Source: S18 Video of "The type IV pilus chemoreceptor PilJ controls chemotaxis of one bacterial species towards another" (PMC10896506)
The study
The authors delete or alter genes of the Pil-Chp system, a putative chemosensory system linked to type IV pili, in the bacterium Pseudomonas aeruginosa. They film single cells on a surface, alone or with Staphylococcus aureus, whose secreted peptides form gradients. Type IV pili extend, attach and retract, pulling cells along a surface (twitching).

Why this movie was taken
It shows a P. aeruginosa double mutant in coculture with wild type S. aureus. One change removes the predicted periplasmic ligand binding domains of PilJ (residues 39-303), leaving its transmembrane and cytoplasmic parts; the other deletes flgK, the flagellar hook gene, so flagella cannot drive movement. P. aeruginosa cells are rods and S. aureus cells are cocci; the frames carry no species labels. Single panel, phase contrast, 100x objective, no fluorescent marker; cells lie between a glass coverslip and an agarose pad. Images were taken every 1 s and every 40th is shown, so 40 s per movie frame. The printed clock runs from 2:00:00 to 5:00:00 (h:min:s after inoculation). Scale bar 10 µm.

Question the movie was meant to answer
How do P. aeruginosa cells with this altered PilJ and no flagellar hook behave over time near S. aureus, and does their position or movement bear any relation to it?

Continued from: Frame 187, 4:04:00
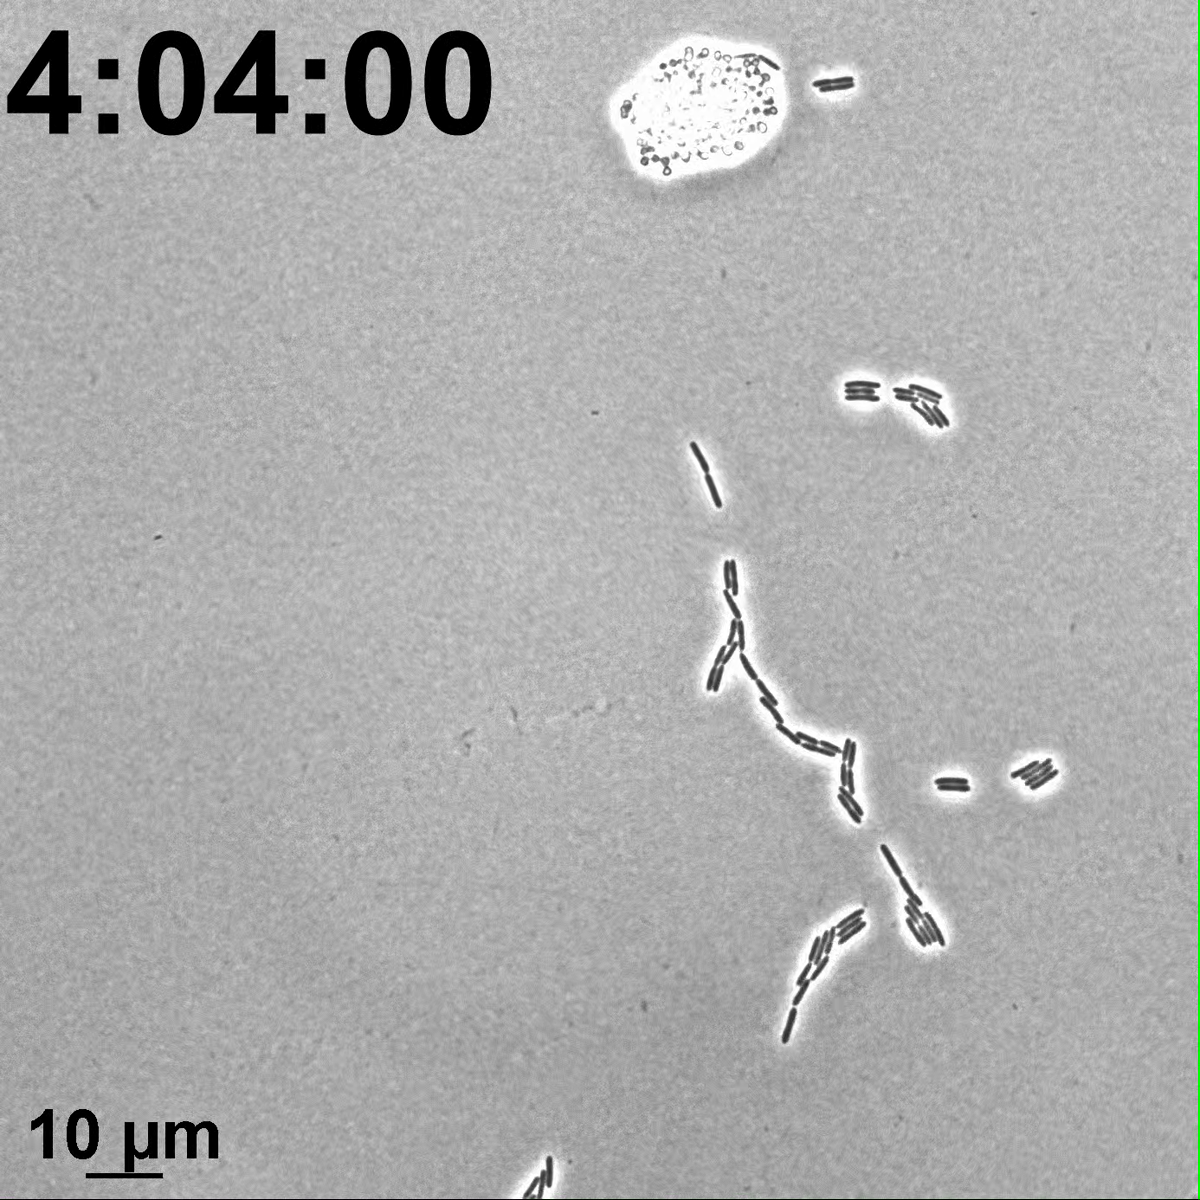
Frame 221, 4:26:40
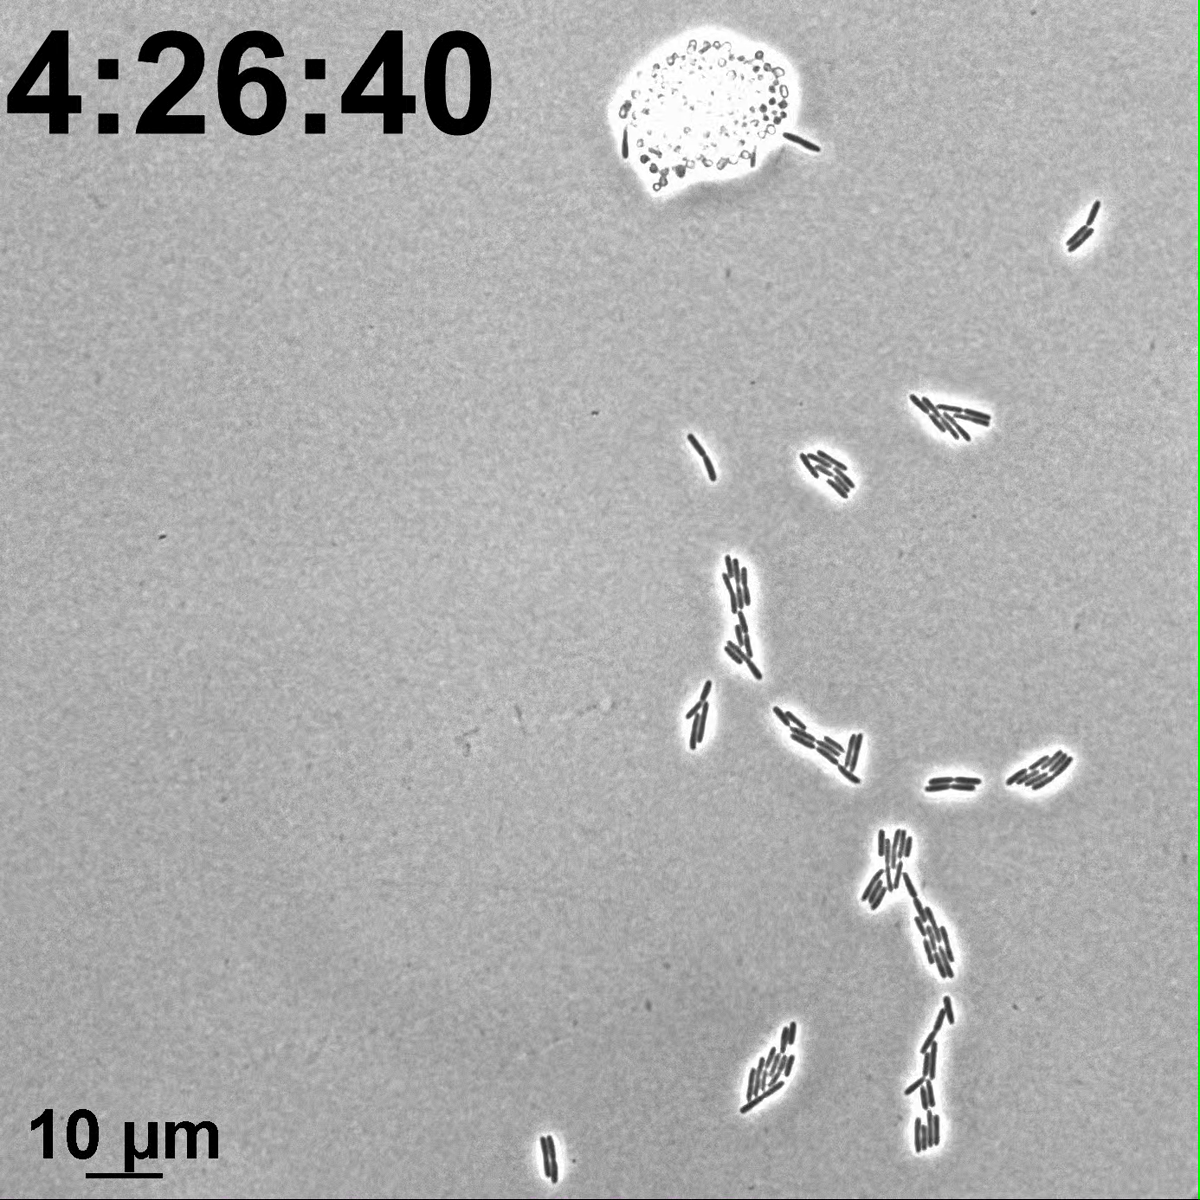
*P. aeruginosa* contact with *S. aureus* proves lasting for some cells, and those cells keep moving along the cluster. One of the rods left at the rim slides about 9 µm down the flank between 4:06:00 and 4:06:40; by 4:07:20 it stands with one end at the margin and stays there. Another lies among the rim cocci until about 4:20:40, then travels roughly 25 µm along the edge by 4:26:00, about a third of the way around. The rods that had moved off linger a few micrometres away until about 4:15:20. Most then leave in a curve, ending roughly 40 µm from the edge, but one stays behind, turns back at 4:18:40 and is again at the margin by 4:19:20. The return could be short-range attraction, a grip on the cocci or chance, and its sisters left from the same place. Pili evidently still pull at the coccal surface, and the cocci show no obvious lysis.

The tracked rods regroup by twitching. The nearer half of the sideways raft touches the lone daughters by 4:10:40 and merges with the advancing parent chain by 4:11:20. By 4:12:40 a raft has parted again, and one daughter is gone from her place, so cells were probably traded. Farther out, one raft runs about 18 µm outward by 4:11:20, while rods from its neighbour join the rods left behind and shift toward *S. aureus* by 4:19:20. The two sideways groups elongate and divide almost in place.

Away from the cluster, sister contacts seem to shape these paths more than the cocci do; cells already touching the cocci can stay.

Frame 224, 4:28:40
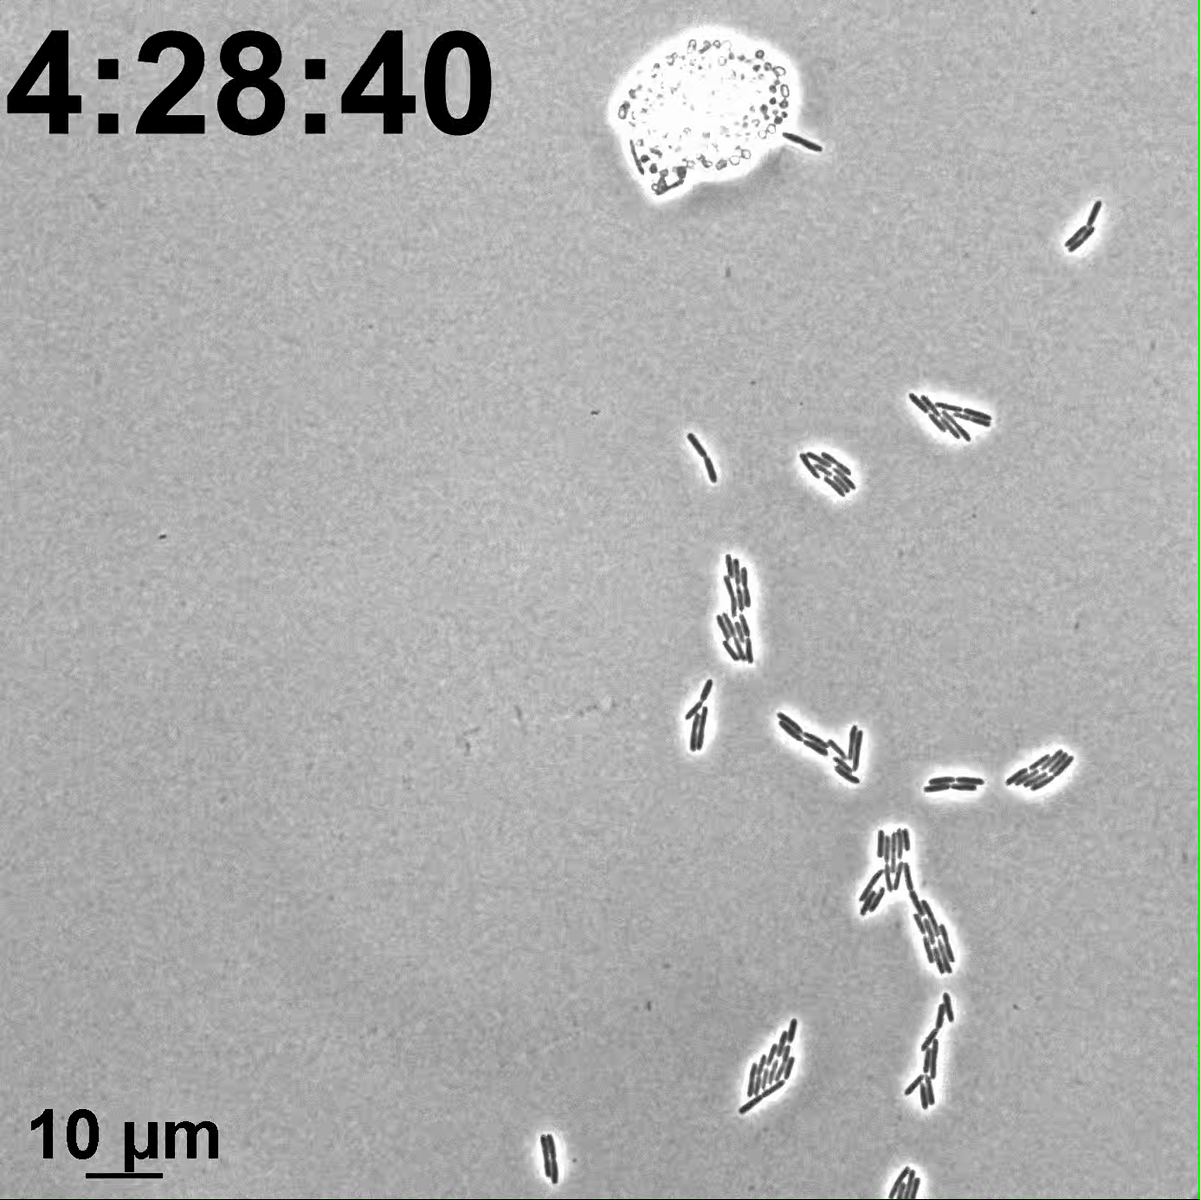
The *P. aeruginosa* mutant sheds another small raft from its outermost chain. About four side-by-side rods separate from their sisters and accelerate away from *S. aureus*, gaining roughly 7 µm in two minutes, with steps growing from about 1.5 to 3 µm until they reach the field's edge. The trailing rods stay put, so pilus retraction again explains the run. The acceleration fits release from the drag of sister adhesion.

In the opposite sense, rods at the outer end of the remaining parent group slide inward by about 2 µm, mostly after 4:28:00, packing the group into tighter tiers. The middle chain restaggers without travelling.

At the *S. aureus* cluster, one rod slips about 2.5 µm along the margin in the last 40 seconds. Another appears at the cluster's projecting tip while one is lost from view farther along the edge, possibly the same cell. Contact therefore does not stop pilus activity. The projecting rod stays attached, and the cocci show no obvious lysis.

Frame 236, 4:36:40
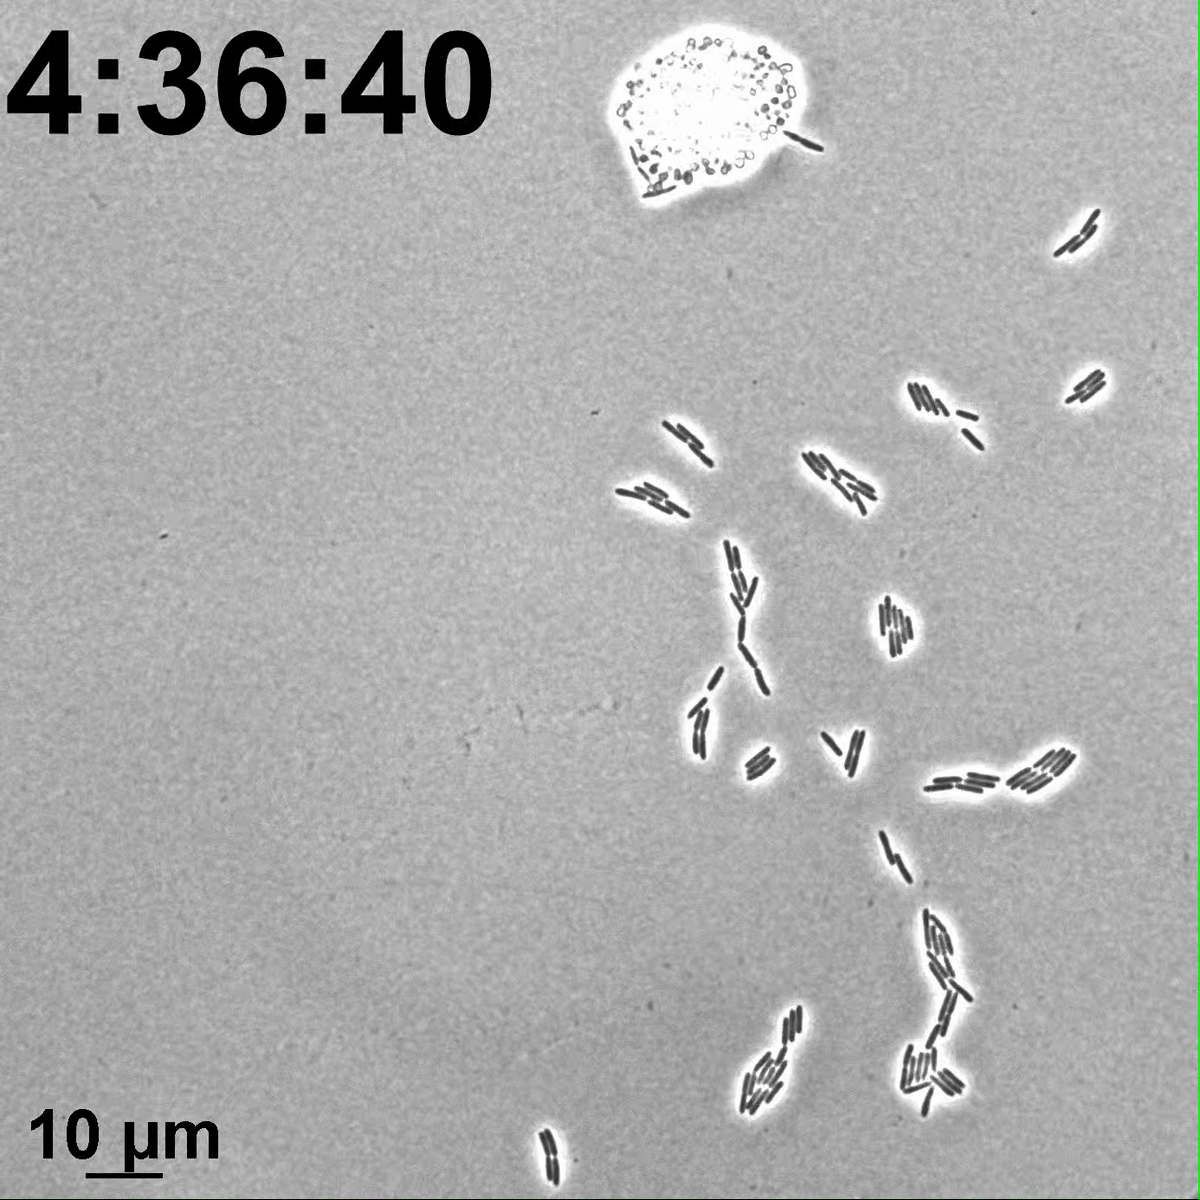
The *P. aeruginosa* mutant makes its longest inward run so far. A raft of about seven or eight rods leaves the middle chain after 4:30:00, slows beside the sideways group until 4:34:00, then covers about 16 µm in 160 seconds. It ends roughly 28 µm closer to *S. aureus*, still more than 55 µm away. The slow phase probably reflects sister adhesion, and the faster one release from it. This raft passed its sisters and kept going, which weakens my earlier reading that inward moves simply end at sisters.

Rods join the old parent group, stretch it into a chain, then split off a front raft about 9 µm closer to the cocci after brushing the lone cells, where rods were probably exchanged.

Meanwhile other middle-chain rods move outward to join the outer chain, and a small raft runs sideways, holding its distance. These opposed paths, along cell axes, still favour unsteered pilus pulling, though a weak bias remains possible. The cocci and attached rods show no obvious damage.

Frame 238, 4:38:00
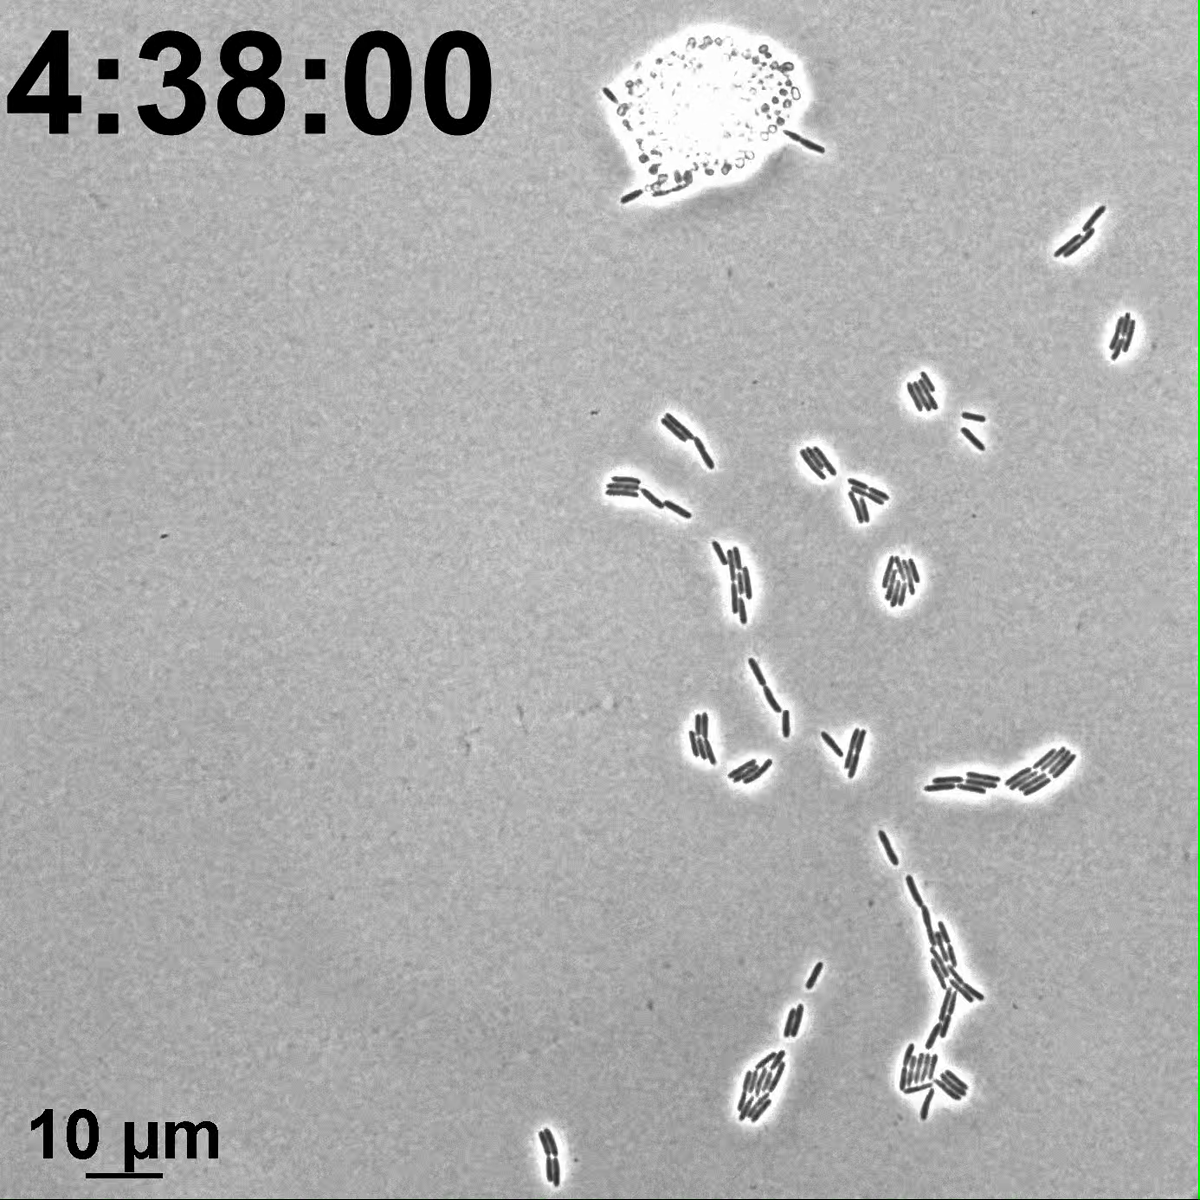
The *P. aeruginosa* mutant keeps exchanging sisters, and the raft on the longest inward run is slowing. It gains about 6 µm more toward *S. aureus*, roughly three quarters of it by 4:37:20, then spreads into a rounded bundle, so its rods' pulls are probably less aligned.

The small sideways raft swings its long axis as it covers about 8 µm, yet its distance to the cocci hardly changes. Pilus retraction can thus turn a group without steering it inward. The stretched old-parent chain breaks by 4:37:20, and its trailing rods slide outward about 5 µm, joined by one from the neighbouring cells. After 4:37:20 a lone rod leaves an outer group inward, while one of a nearby pair apparently slips outward to the large chain.

At the cocci, one rod now juts beyond the cluster's tip and another appears on the adjacent margin, probably cells already there that moved along or out of it. Contact still permits pulling, and no lysis is evident. The opposed moves again show no common direction.

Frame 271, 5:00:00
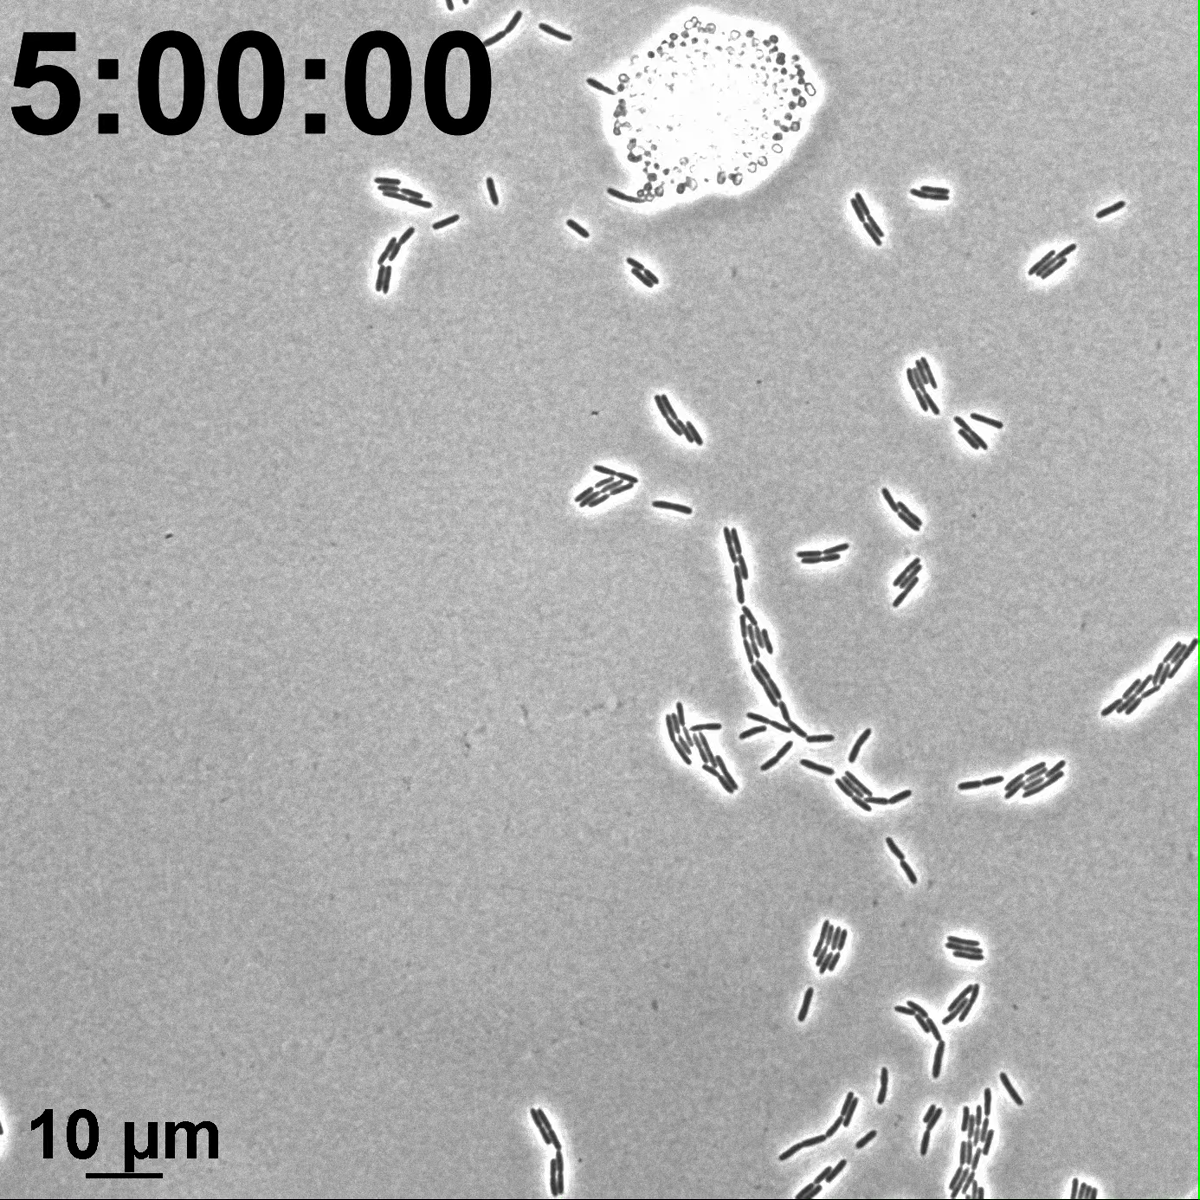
A large *P. aeruginosa* raft runs right up to *S. aureus*, then goes past it. The inward-running raft meets its neighbours at about 4:46:00, merges with the nearest of them by 4:47:20 and leaves small groups behind. Now about 15 rods, it covers some 26 µm between 4:48:00 and 4:50:40, and by 4:52:00 lies about 4 µm from the cluster's edge. It then slides on sideways, dropping rods, splits, and is about 20 µm away by 4:54:40. Of three rods lying at the cluster's tip as it passes, two are gone by 4:52:40, probably swept along with it. Pili clearly power long approaches. So close a pass keeps weak attraction possible, but the raft neither turned in nor stopped where peptide should be most concentrated.

Contacts at the cluster keep turning over. The projecting rod has divided; one daughter leaves at 4:42:00, and the other follows by 4:45:20. A new pair from outside the field skims the flank within 1-2 µm at 4:56:40 and is about 11 µm off by 5:00:00. Two rods still touch the cluster then, and the cocci keep growing without obvious lysis.

Elsewhere, one raft leaves the field, another runs to its edge, the outermost group scatters, and parent rods rejoin into a chain. In other work, wild-type cells leave rafts as single cells and surround such clusters (PMC6910820). Here, nearly an hour after first contact, no such ring has formed. That is consistent with weakened directional sensing, though this movie lacks a PilJ-intact control and few rods were near.

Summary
*P. aeruginosa* twitches by extending, attaching and retracting type IV pili, while the Pil-Chp system is thought to tune pilus activity and direction. *S. aureus* peptides presumably form a gradient, unseen here. From 2:00:00 to about 2:40, roughly eight mutant rods mainly grew, divided and slid against their sisters. A raft then broke free and travelled about 20 µm by 2:52:00, far too fast for growth. With flagellar propulsion disabled and nearby specks and cells left behind, pilus retraction is the likely motor. More rafts left, at first away from the cocci, then from 3:32 also toward them and sideways. Rods from outside the field touched the cluster by 4:03:20; some left, one came back, and others stayed and moved along its rim. Rafts repeatedly split, paused and rejoined. One of about 15 rods came within about 4 µm of the cluster at 4:52:00, then moved off. By 5:00:00 rods were scattered across much of the field, while the cocci had kept multiplying.

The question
The movie answers this partly. Rods lacking PilJ's periplasmic domains still twitch vigorously, beginning near 2:44 and spreading widely by 5:00:00. In the same study, cells lacking all of PilJ as well as flgK stayed as one packed colony beside *S. aureus* until almost 4:50, so the remaining part of PilJ probably keeps the pili working. Movement here shows no consistent relation to *S. aureus*: early rafts go outward (2:56:00, 3:28:40), later ones go inward, sideways and outward at once (3:51:20, 4:36:40). Across the field, the rods' average distance from the cluster hardly changed after about 3:50. Contact occurs and can last (4:04:00 to 4:26:40), but the close pass at 4:52:00 ends in departure, and only two rods touch the cluster at 5:00:00. In the study's wild-type coculture, single rods lined the cluster's rim within about 25 minutes of first reaching it, though from a larger, closer group. Loss of directional response fits this, and a later review reports that mutants lacking residues 39-303 stay motile but do not chemotax (PMC12632253). From this field alone, a weak bias or short-range holding cannot be excluded, and without a PilJ-intact, flgK-deleted control the cause cannot be assigned to PilJ.

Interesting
Rods travel mostly as side-by-side rafts, with more singles and pairs late on. In other work, wild-type cells near *S. aureus* leave rafts and move singly (PMC6910820), so staying in rafts may mean a missed signal; loss of flagella or few cells could also explain it. Rafts peeled off in much the same way, from about 2:55, in the study's film of this PilJ mutant growing alone with its flagella, so *S. aureus* is probably not needed to release them. Tracking raft sizes with and without *S. aureus*, in PilJ-intact and altered strains all lacking flgK, would test this.

Movement begins after more than 40 minutes of near stillness, then comes in bursts. Slow build-up of pili or cAMP after surface contact could explain the delay, and adhesion release the bursts. The pattern is clear; the cause is a guess. A cAMP reporter and labelled pili, filmed in the same cells, would show whether either rises before departure.

Cells that reach the cocci can follow the rim, one for about 25 µm, without the sensing domains. Pili gripping the cocci, or simple trapping in the cluster's edge, could do this without any gradient sensing. The rim running is clear; its cause is not. The cocci keep growing without obvious lysis, but too few rods or too little time could explain that, and death without lysis would be missed. A viability dye, and counts of contact time per cell beside a PilJ-intact strain, would separate these.

